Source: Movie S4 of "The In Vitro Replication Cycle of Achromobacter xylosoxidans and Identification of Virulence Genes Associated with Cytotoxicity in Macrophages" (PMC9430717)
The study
The authors infect J774a.1 mouse macrophage cells with the clinical isolate GN050 and follow bacteria and host cells over time, with or without antibiotics that do not cross eukaryotic membranes.

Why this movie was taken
J774a.1 cells were infected for 30 min (MOI 5) with GN050 carrying pDBD2sfGFP, then treated for 30 min with antibiotics to kill extracellular bacteria. Here gentamicin (50 µg/ml) and polymyxin B (10 µg/ml) were then kept in the medium throughout; chloramphenicol (10 µg/ml) maintained the plasmid. Only two fluorescence channels are shown, merged in one panel, with no bright field: green (FITC) is sfGFP made by the bacteria; red (dsRED) is propidium iodide, which enters the nuclei of damaged host cells. Imaged every 15 min for 20 h; no clock is printed. Scale bar 25 µm.

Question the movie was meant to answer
When extracellular bacteria are kept under antibiotics, how do the bacterial (green) and host-damage (red) signals each change over time, and how do they relate?

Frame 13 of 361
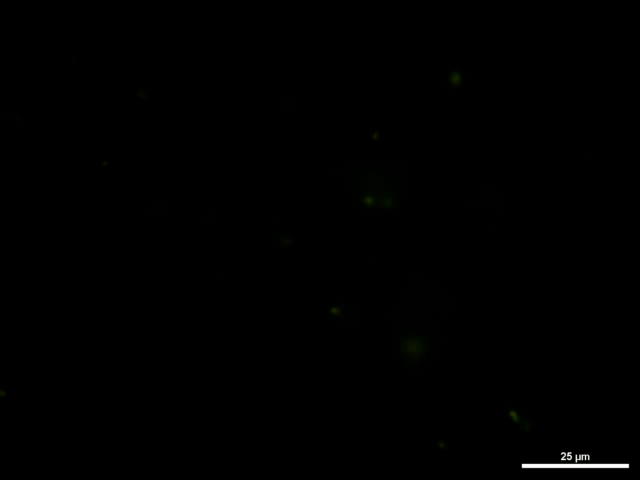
The system is a J774a.1 macrophage culture carrying *Achromobacter xylosoxidans* GN050. Macrophages normally engulf bacteria into phagosomes, which acidify and fuse with lysosomes to kill them; a pathogen that survives there can multiply and injure its host from within. Gentamicin and polymyxin B remain in the medium and should kill exposed bacteria while largely sparing those behind host membranes, so the experiment asks whether the sheltered bacteria can grow and whether host damage follows. sfGFP reports bacteria that have made the protein, though it can outlast their death, and propidium iodide reports loss of host membrane integrity when it reaches nuclear DNA.

At this early stage the bacterial load is low: sfGFP marks about a dozen scattered foci, most only one to a few micrometres across, probably single bacteria or small groups. A bright-field companion recording of the same field shows the brightest foci lying over macrophages, so they are probably cell-associated, though overlap alone cannot prove they are inside. The broader focus, about 6 µm wide, overlies a large rounded macrophage and is probably out-of-focus bacteria in a tall cell. No nucleus-sized propidium iodide signal is evident, so the macrophages show no detectable membrane failure. The brighter foci also appear weakly in the propidium iodide channel, at a similar fraction of their sfGFP, which fits signal overlap better than dye in permeabilised bacteria.

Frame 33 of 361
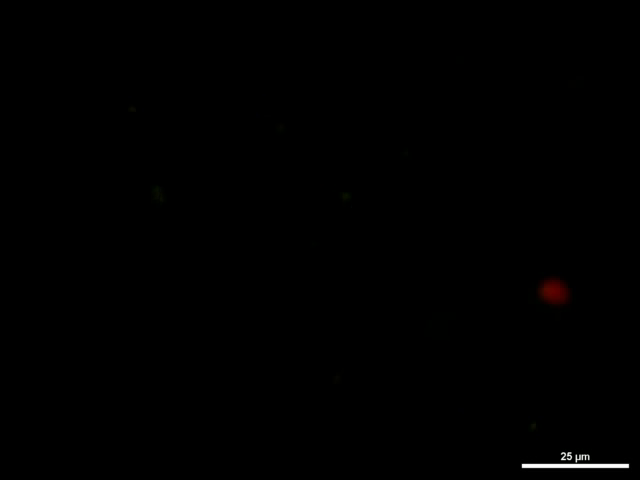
One host cell has now lost membrane integrity: propidium iodide fills a single compact nucleus about 5–7 µm across, where none was stained before. In the bright-field companion recording a macrophage already in the field rounds up, then collapses within about one imaging step into a shrunken, granular body, and this is the body that stains, so it did not drift in dead. It keeps its stain while shifting about 7 µm, so this is a lasting change. No bright bacterial cluster accompanies it; a faint warmer spot over the nucleus could be a bacterium or uneven staining. A heavy bacterial burden therefore does not visibly precede this death. A few bacteria too dim to detect, background death in culture, or drug or light stress could each explain it.

The bacteria show no net expansion. The broad sfGFP focus fades unevenly, and most remaining foci are small and weak, though some brighten and dim between time points. Several dim together at the latest step, which points to a focus shift more than to simultaneous killing. Macrophages are probably digesting some bacteria, but phagosomal acid can also dim sfGFP, and bleaching could contribute.

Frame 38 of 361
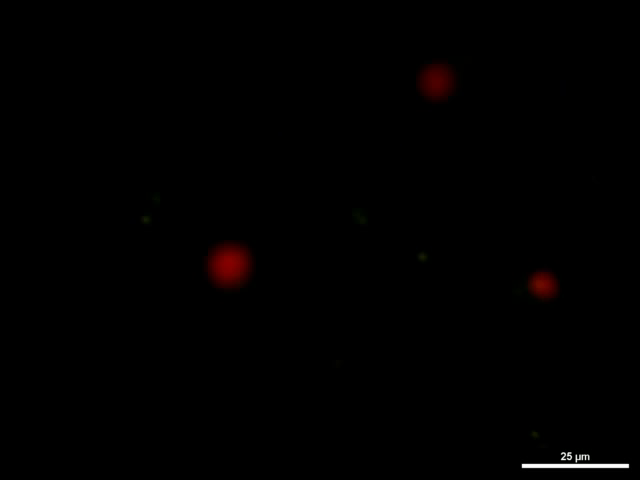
Propidium iodide now marks two more host cells, making three membrane-compromised macrophages instead of one. Both new signals appear within one imaging step, about 15 minutes if the frames evenly span the 20 h, at sites with no stain before. Dye can flood a nucleus that fast once the plasma membrane fails. In the bright-field companion recording both sites held resident macrophages one step earlier, one still spread and attached and the other newly rounded, so these are probably abrupt, lytic deaths with little visible warning. Both signals are about 7–8 µm wide at half-maximum, broader than the first nucleus at about 5 µm, which suggests nuclei that have not shrunk, although defocus blurs them.

The first nucleus has moved about 3 µm since the previous step and about 10 µm since it first stained. Bright field shows it as a loose corpse touching live neighbours, which are probably pushing or pulling it.

The bacteria still do not expand: sfGFP remains in a few faint foci, and none is conspicuous at either new site. Damage is therefore rising without visible bacterial growth. Toxins, inflammatory death or stress from drugs or light remain possible causes.

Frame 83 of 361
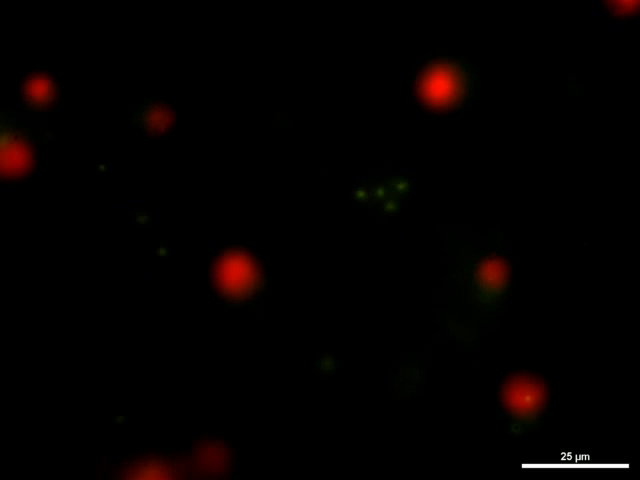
Host-cell death is now accelerating. Over about 2.5 h, if frames are evenly spaced, the macrophages with propidium iodide-stained nuclei rise from three to about ten, including several at the field edges, joining one after another rather than all at once. The two nuclei stained in the last step stayed in place and brightened, one levelling off after roughly 45 min and the other over nearly 2 h, which fits dye continuing to load onto DNA after the membrane fails.

The oldest stained nucleus moves about 12 µm and ends wedged between live neighbours in the bright-field companion recording, so it was probably dragged, or partly engulfed, by them. An sfGFP focus meets it, then gives way to faint haze, perhaps bacterial breakdown or autofluorescence. A later-stained nucleus carries a small focus from its first appearance, but most show no bright cluster.

Bacterial growth remains limited. Four foci gather within about 12 µm where no nucleus is stained, and bright field places them over one intact macrophage. Their number fluctuates between three and four, so regrouping or focus explains this as well as division does. Damage is outpacing visible bacterial expansion.

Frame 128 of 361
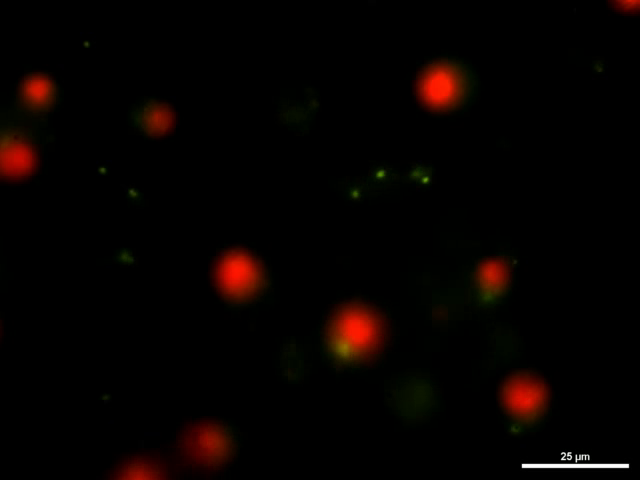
A bacteria-carrying macrophage fails here, but it was already dying as its bacteria brightened. In the bright-field companion recording this host blebs and rounds into a compact sphere just as the sfGFP patch beside its nucleus begins to brighten; the patch's total signal roughly triples in about 45 min, if frames are evenly spaced. Rounding alone could gather bacteria into focus, so growth or new sfGFP is possible but not needed at this stage. Propidium iodide then faintly fills the adjoining nucleus, about 1.4 h after blebbing began, and saturates within about 25–30 minutes, with the patch still at its edge. Blebbing before leakage fits an apoptosis-like death that ends in secondary membrane rupture, unlike the abrupt early deaths. The nucleus's half-maximum width changes little, so its apparent swelling is mostly glare.

The group of about four foci spreads to some 17 µm and brightens without clear division or any stained nucleus; bright field shows its host still spread and intact.

Stained nuclei rise only from about ten to eleven, but bright field shows at least four other macrophages starting to bleb and round without taking up dye. The lull in staining therefore hides cells already committed to die.

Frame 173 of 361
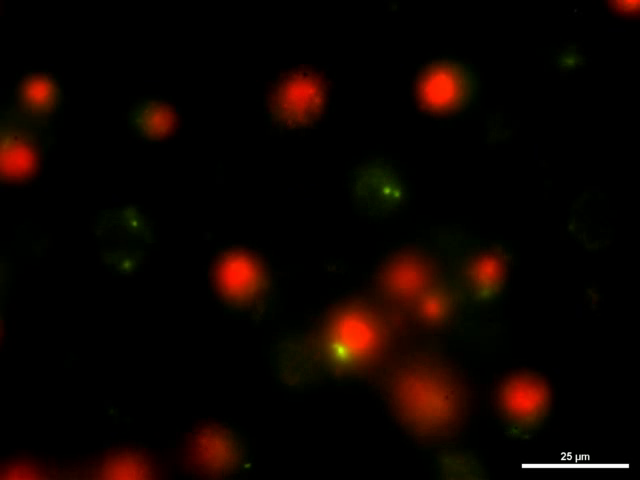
Macrophage death resumes in a second burst. Propidium iodide-positive cells rise from about eleven to fifteen, and most of the new staining appears within about 25 minutes late in this roughly 2.5 h interval. The bright-field companion recording shows that the new cells for which it can be followed had been blebbed and rounded for about 2–4 h, so membrane failure here is the late end of a slow death, probably secondary necrosis after apoptosis-like injury. A small extra signal beside the macrophage with the sfGFP patch, faint from the start, is refractile debris that gains dye rather than another nucleus. The new cells are far enough apart that contact alone cannot explain their timing. Two of them previously held only cell-sized haze in the sfGFP channel, without bright bacteria. The mottled upper signal may be clumped chromatin plus cytoplasmic RNA.

The group of four foci draws together, leaving two distinct foci in a rounded, propidium iodide-negative haze about 12 µm wide. Bright field shows one host rounding and blebbing at that moment, so this macrophage is entering the same slow death.

The patch in the damaged macrophage becomes more compact at half-maximum, yet its total sfGFP nearly doubles after membrane failure. Modest growth or continued sfGFP synthesis is probable, though refocusing could sharpen it.

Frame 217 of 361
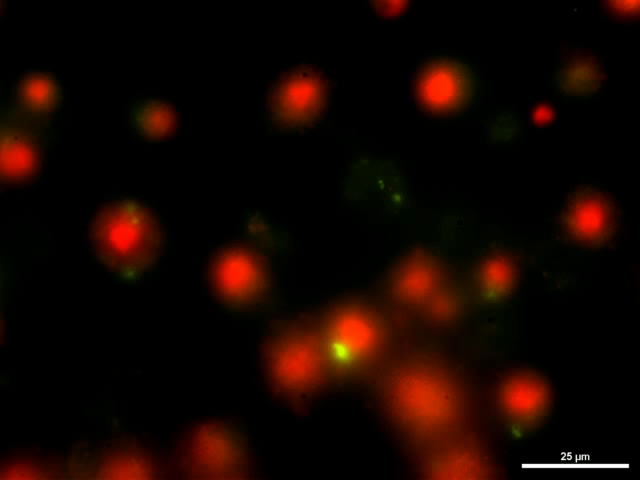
Macrophages keep losing membrane integrity. Propidium iodide-positive cells rise from about fifteen to 22 over roughly 2.4 h, if frames are evenly spaced, mostly in two short pulses. Several appear where cell-sized haze in the sfGFP channel had already marked a host, so the haze is probably host autofluorescence.

The clearest death is a macrophage with two sfGFP foci at opposite edges. In the bright-field companion recording it had been rounded, with a condensed-looking nucleus, for over 2 h. The foci barely change until propidium iodide enters within about 25 minutes, filling the nucleus brightly and the surrounding cytoplasm, probably bound to RNA, more weakly. The foci stay put, so the bacteria were cell-associated, and no local expansion preceded rupture. Another new signal, about 4–5 µm wide, is a small body containing nuclear dye that had separated from a shrunken macrophage; the remnant beside it stays unstained, probably because it holds no DNA. A further host near the upper right balloons into a thin-walled ghost about 18 µm wide and stains only weakly, so deaths differ in form.

The central macrophage remains unstained while its foci fluctuate and fade, so carrying bacteria does not dictate when a cell fails. The patch in the long-damaged macrophage gains almost half again in total sfGFP and broadens from about 3 to 4 µm at half-maximum while its nucleus stays steady, so limited growth is probable.

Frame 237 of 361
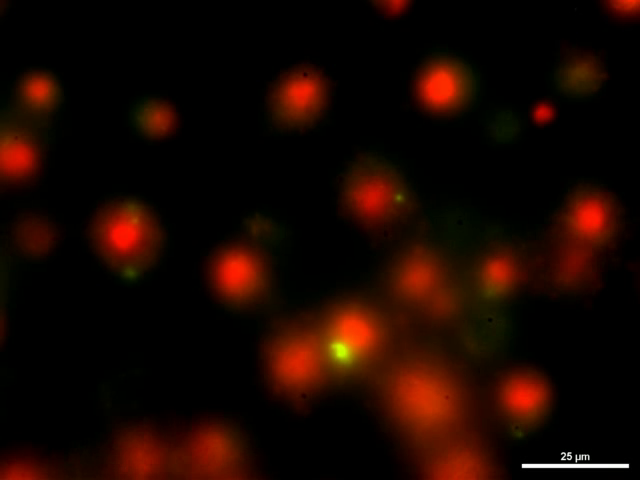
The central macrophage, which had long carried bacteria without taking up propidium iodide, has now lost membrane integrity, nearly 3 h after it rounded and blebbed in the bright-field companion recording. The dye enters within about one 15-minute imaging step, if frames are evenly spaced, first mottling much of the cell and then concentrating over a nucleus about 9–10 µm wide. RNA probably binds the early dye before DNA dominates. The stain surrounds the smaller sfGFP foci and leaves the brighter one at the cell's edge, supporting the view that one host held them all.

Those foci did not expand before failure. Afterwards the smaller ones disappear while the brighter one persists; antibiotic may have reached newly exposed bacteria, but propidium iodide glare or a focus shift could also hide them.

Two or three other dim signals appear at different times, one an elongated smear beside an older nucleus, where bright field shows a granular, disintegrating cell. The haze of a nearby unstained macrophage becomes clearer as that cell, already round, starts to bleb, so its death has probably begun too. The bright bacterial patch keeps widening slightly, from about 4.4 to 5 µm at half-maximum, but no other focus grows, so damage still rises without general bacterial growth.

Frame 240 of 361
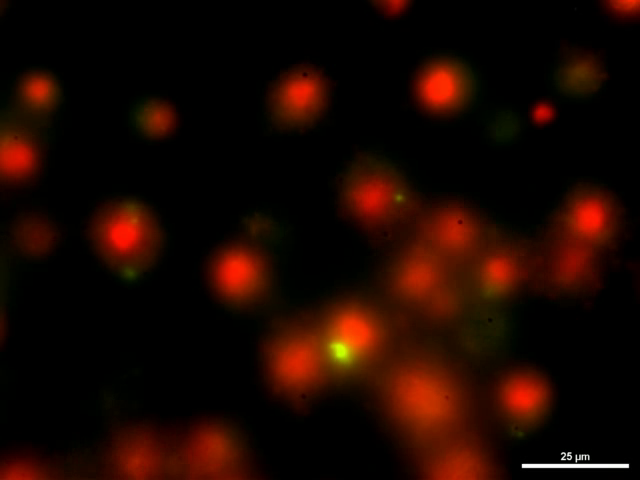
Another macrophage has lost membrane integrity, in the gap between three neighbours that were already stained. Propidium iodide appears abruptly, within a single imaging step, with a soft-edged core about 10–12 µm wide and a weaker surround, probably nuclear DNA plus cytoplasmic RNA blurred by defocus. Faint cell-sized haze in the sfGFP channel already occupied this site, and the bright-field companion recording shows a rounded, nucleated macrophage there until this step, so a resident cell failed in place. It had been round for about 3 h, again placing membrane failure late in the death. This also supports reading the haze as host autofluorescence.

No discrete sfGFP focus is visible there before or after staining, so a large bacterial group did not visibly precede this failure. A few dim or out-of-focus bacteria could be missed. Contents released by dying neighbours might have contributed, but two adjacent macrophages, one hazy and blebbing and the other still spread in bright field, exclude the dye, so proximity alone does not decide the timing. The hazy object farther off, near the upper right, is a remnant without a nucleus and says nothing about survival.

The bright bacterial patch and the foci at other damaged cells do not visibly change over this single step, so damage again rises without bacterial expansion.

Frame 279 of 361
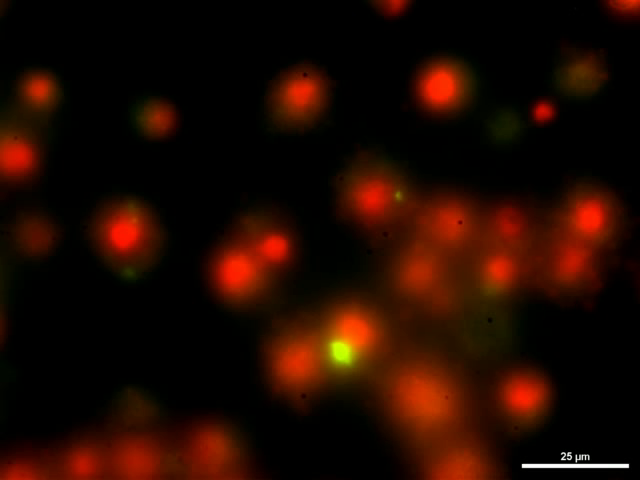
Bacteria in the long-damaged macrophage keep gaining sfGFP while host death continues. Their compact patch grows from about 5 to 6.6 µm at half-maximum and its total signal rises by about a third over roughly 2.2 h, if frames are evenly spaced, while the adjoining stained nucleus hardly changes, making refocusing or propidium iodide overlap less likely. Limited growth or continued sfGFP synthesis in a pocket still shielded from antibiotic probably explains this, though recovery of sfGFP from vacuolar acid could also contribute.

Three more macrophages lose membrane integrity, at separate times and places. Beside an older dead cell, propidium iodide first dimly marks a nucleus and then saturates it within about 25 minutes; the nucleus stays compact, and the bright-field companion recording shows it displaced to the edge of a blebbed, vacuolated cell before the dye enters. Others appear earlier near the lower edge and later within the central cluster. None shows a conspicuous resident sfGFP focus beforehand.

Elsewhere bacteria do not expand: one faint focus beside a dead cell disappears, perhaps killed or detached, and another persists. Bacterial gain therefore remains confined to one host while damage is widespread.

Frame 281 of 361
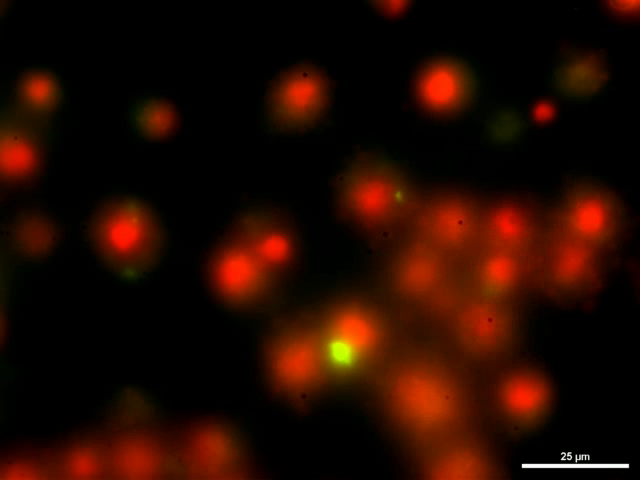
Another macrophage in the central cluster has lost membrane integrity. Propidium iodide appears within a single imaging step, if frames are evenly spaced, in a cell about 11–12 µm wide just below an already damaged neighbour. The stain is weak, with a slightly brighter core, probably early or out-of-focus labelling of cytoplasmic RNA and nuclear DNA. This site previously held dim, cell-sized haze in the sfGFP channel and no discrete focus, so a resident cell failed without a large bacterial load; a few dim bacteria could be missed. It is the nearby hazy cell that was still excluding dye earlier: in the bright-field companion recording it stays rounded here for almost 3 h after it began to bleb. It outlasted its neighbours, but was already dying.

Higher in the cluster, the recently and dimly stained nucleus brightens over the same step, consistent with dye continuing to load onto DNA after the membrane first leaks.

The bright bacterial patch and smaller sfGFP foci do not visibly change. The hazy object near the upper right still takes up no dye, but it is a cell remnant whose nucleus-containing body separated and stained earlier, so it is not a survivor. Damage again advances without visible bacterial growth.

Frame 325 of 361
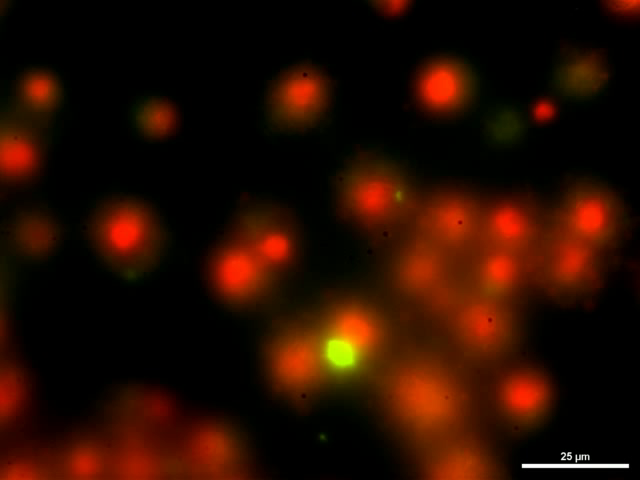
The bacteria in the long-damaged macrophage are still gaining sfGFP. The bright core of their patch widens gradually from about 5 to 7 µm over roughly 2.4 h, if frames are evenly spaced, while the adjoining stained nucleus holds steady. This sustained rise strengthens the case for local growth in a pocket that antibiotic reaches poorly, perhaps a surviving vacuole or a dense, partly tolerant cluster, though glare exaggerates the size and more sfGFP per bacterium could contribute.

Elsewhere, foci beside a dead macrophage fade, probably through bacterial death, sfGFP loss or bleaching. A new small focus appears abruptly about 20 µm from the patch and stays put. The bright-field companion recording shows bare substrate there, so it is not carried by a macrophage; it is probably one bacterium or a small group that was released and settled in antibiotic-containing medium, and it need not be viable.

Two more macrophages take up propidium iodide, first at the left edge, then beside cell-sized haze near the lower edge, neither with an obvious bacterial focus. The second stain fills a compact nuclear body at the side of a blebbed cell. Damage is slowing because almost no intact hosts remain in the bright-field view.

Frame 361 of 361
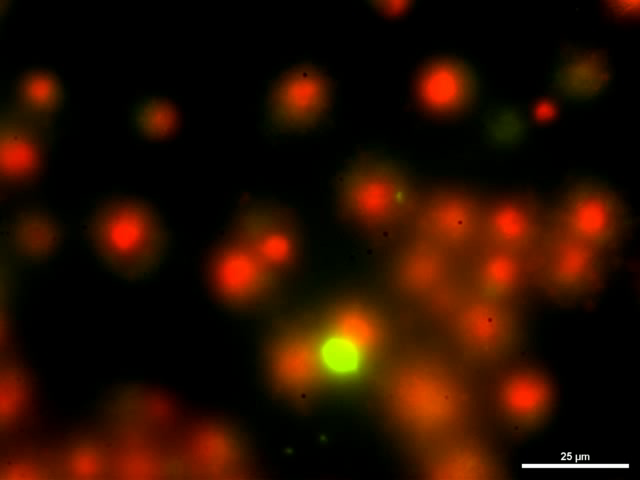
Host-cell death has reached a plateau, while the surviving bacterial cluster keeps gaining sfGFP. No additional macrophage takes up propidium iodide over about 2 h, if frames are evenly spaced, and already damaged nuclei stay stained. The bright-field companion recording shows no clearly intact macrophage left in the field, so the plateau means that susceptible hosts have run out, not that the survivors are protected. The one hazy object near the upper right without dye is a nucleus-free remnant.

The bright core of the bacterial patch widens steadily from about 7 to 9 µm beside an unchanged nucleus. Its host's membrane failed some 13 h ago, so the plasma membrane can no longer fully protect these bacteria. Growth within an intact vacuole, a dense cluster or antibiotic tolerance probably explains the gain, though saturation and glare exaggerate it.

A second tiny focus appears about 8 µm from the earlier settled one, also on bare substrate, and both persist, perhaps released bacteria, while a faint focus beside a dead macrophage disappears. Overall, damage became universal among visible hosts and bacterial gain stayed almost confined to one site. Without uninfected or drug-only controls here, bacterial killing cannot be separated from other stresses.

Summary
Macrophages engulf bacteria and normally kill them in phagolysosomes, but the same compartment can hide survivors from gentamicin and polymyxin B; other *Achromobacter* isolates persist in late phagolysosomes [PMC7614980]. Here sfGFP reports bacteria and propidium iodide reports failed host membranes. Times assume evenly spaced frames over 20 h. Host shape comes from the bright-field companion recording (Movie S3), which shows the same field.

At about 0.7 h, a dozen weak bacterial foci were present and no host nucleus was stained. The first macrophage was stained by 1.8 h, about ten by 4.6 h, and about 22 by 12 h. About 32 were stained by roughly 17 h, after which no more were added and no clearly intact macrophage remained. Two of the earliest deaths were abrupt; many later ones followed about 1.5–4 h of blebbing and rounding. Most had no conspicuous bacterial group.

Most foci stayed small, faded or disappeared. In one cluster, sfGFP first rose at 5–6 h as its host blebbed and rounded. Its nucleus took up dye from about 6.6 h, and the cluster then gained signal almost continuously to the end; its bright core widened from about 5 µm at 15–16 h to 9 µm at 20 h, probably through local bacterial growth.

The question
The movie answers partly. Host damage rises early and widely, from none (frame 13) to about ten cells (frame 83) and 22 (frame 217), then levels off (frames 325–361) because hosts run out. Bacterial signal stays low and scattered, with one exception, the expanding cluster (frames 128–361). The two signals are therefore largely uncoupled across the field. Even in the host with the cluster, blebbing began together with the sfGFP rise, so bacterial expansion was not shown to come first; two other macrophages carrying foci failed without visible expansion (frames 217, 237). In the antibiotic-free companion (Movie S2, one field), bright bacterial area ended about 19 times larger, 1,730 against 90 µm², while stained hosts reached a similar number, about 31. Constant antibiotic thus accompanies much less bacterial growth but no clear sparing of hosts, if display settings match. Without uninfected or drug-only controls, the cause of death stays open; in other work, the high antibiotic levels needed against *Achromobacter* harmed macrophages or killed intracellular bacteria [PMC7614980].

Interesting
1. The cluster kept gaining sfGFP for about 13 h after its host became permeable, while some small foci disappeared. A persisting vacuole, dense aggregate or drug tolerance could protect it. I am fairly confident of the gain, but not of the cause. Recover the bacteria for drug-susceptibility tests, and image vacuole and host membranes with labelled antibiotic.

2. Staining came in bursts separated by lulls, but bright field shows cells already blebbing during the lulls (frames 94–160). Dye entry is thus a late marker in many cells, probably secondary necrosis, which caspase-3 and gasdermin E can drive in mouse macrophages [PMC6797504]. The order is fairly certain; the pathway is not. Compare uninfected and drug-only cultures with caspase-3, caspase-1 and gasdermin inhibition.

3. Deaths took different forms: abrupt staining with little warning (frame 38), slow blebbing, a thin-walled ballooned ghost, and a small nuclear body that left an unstained remnant behind (frame 217). The pyroptosis reported for *Achromobacter* in human macrophages [PMC7614980] could account for some. Test with annexin V and caspase reporters in three-dimensional time-lapse, with a nuclear dye so that DNA-free remnants are not counted as survivors.

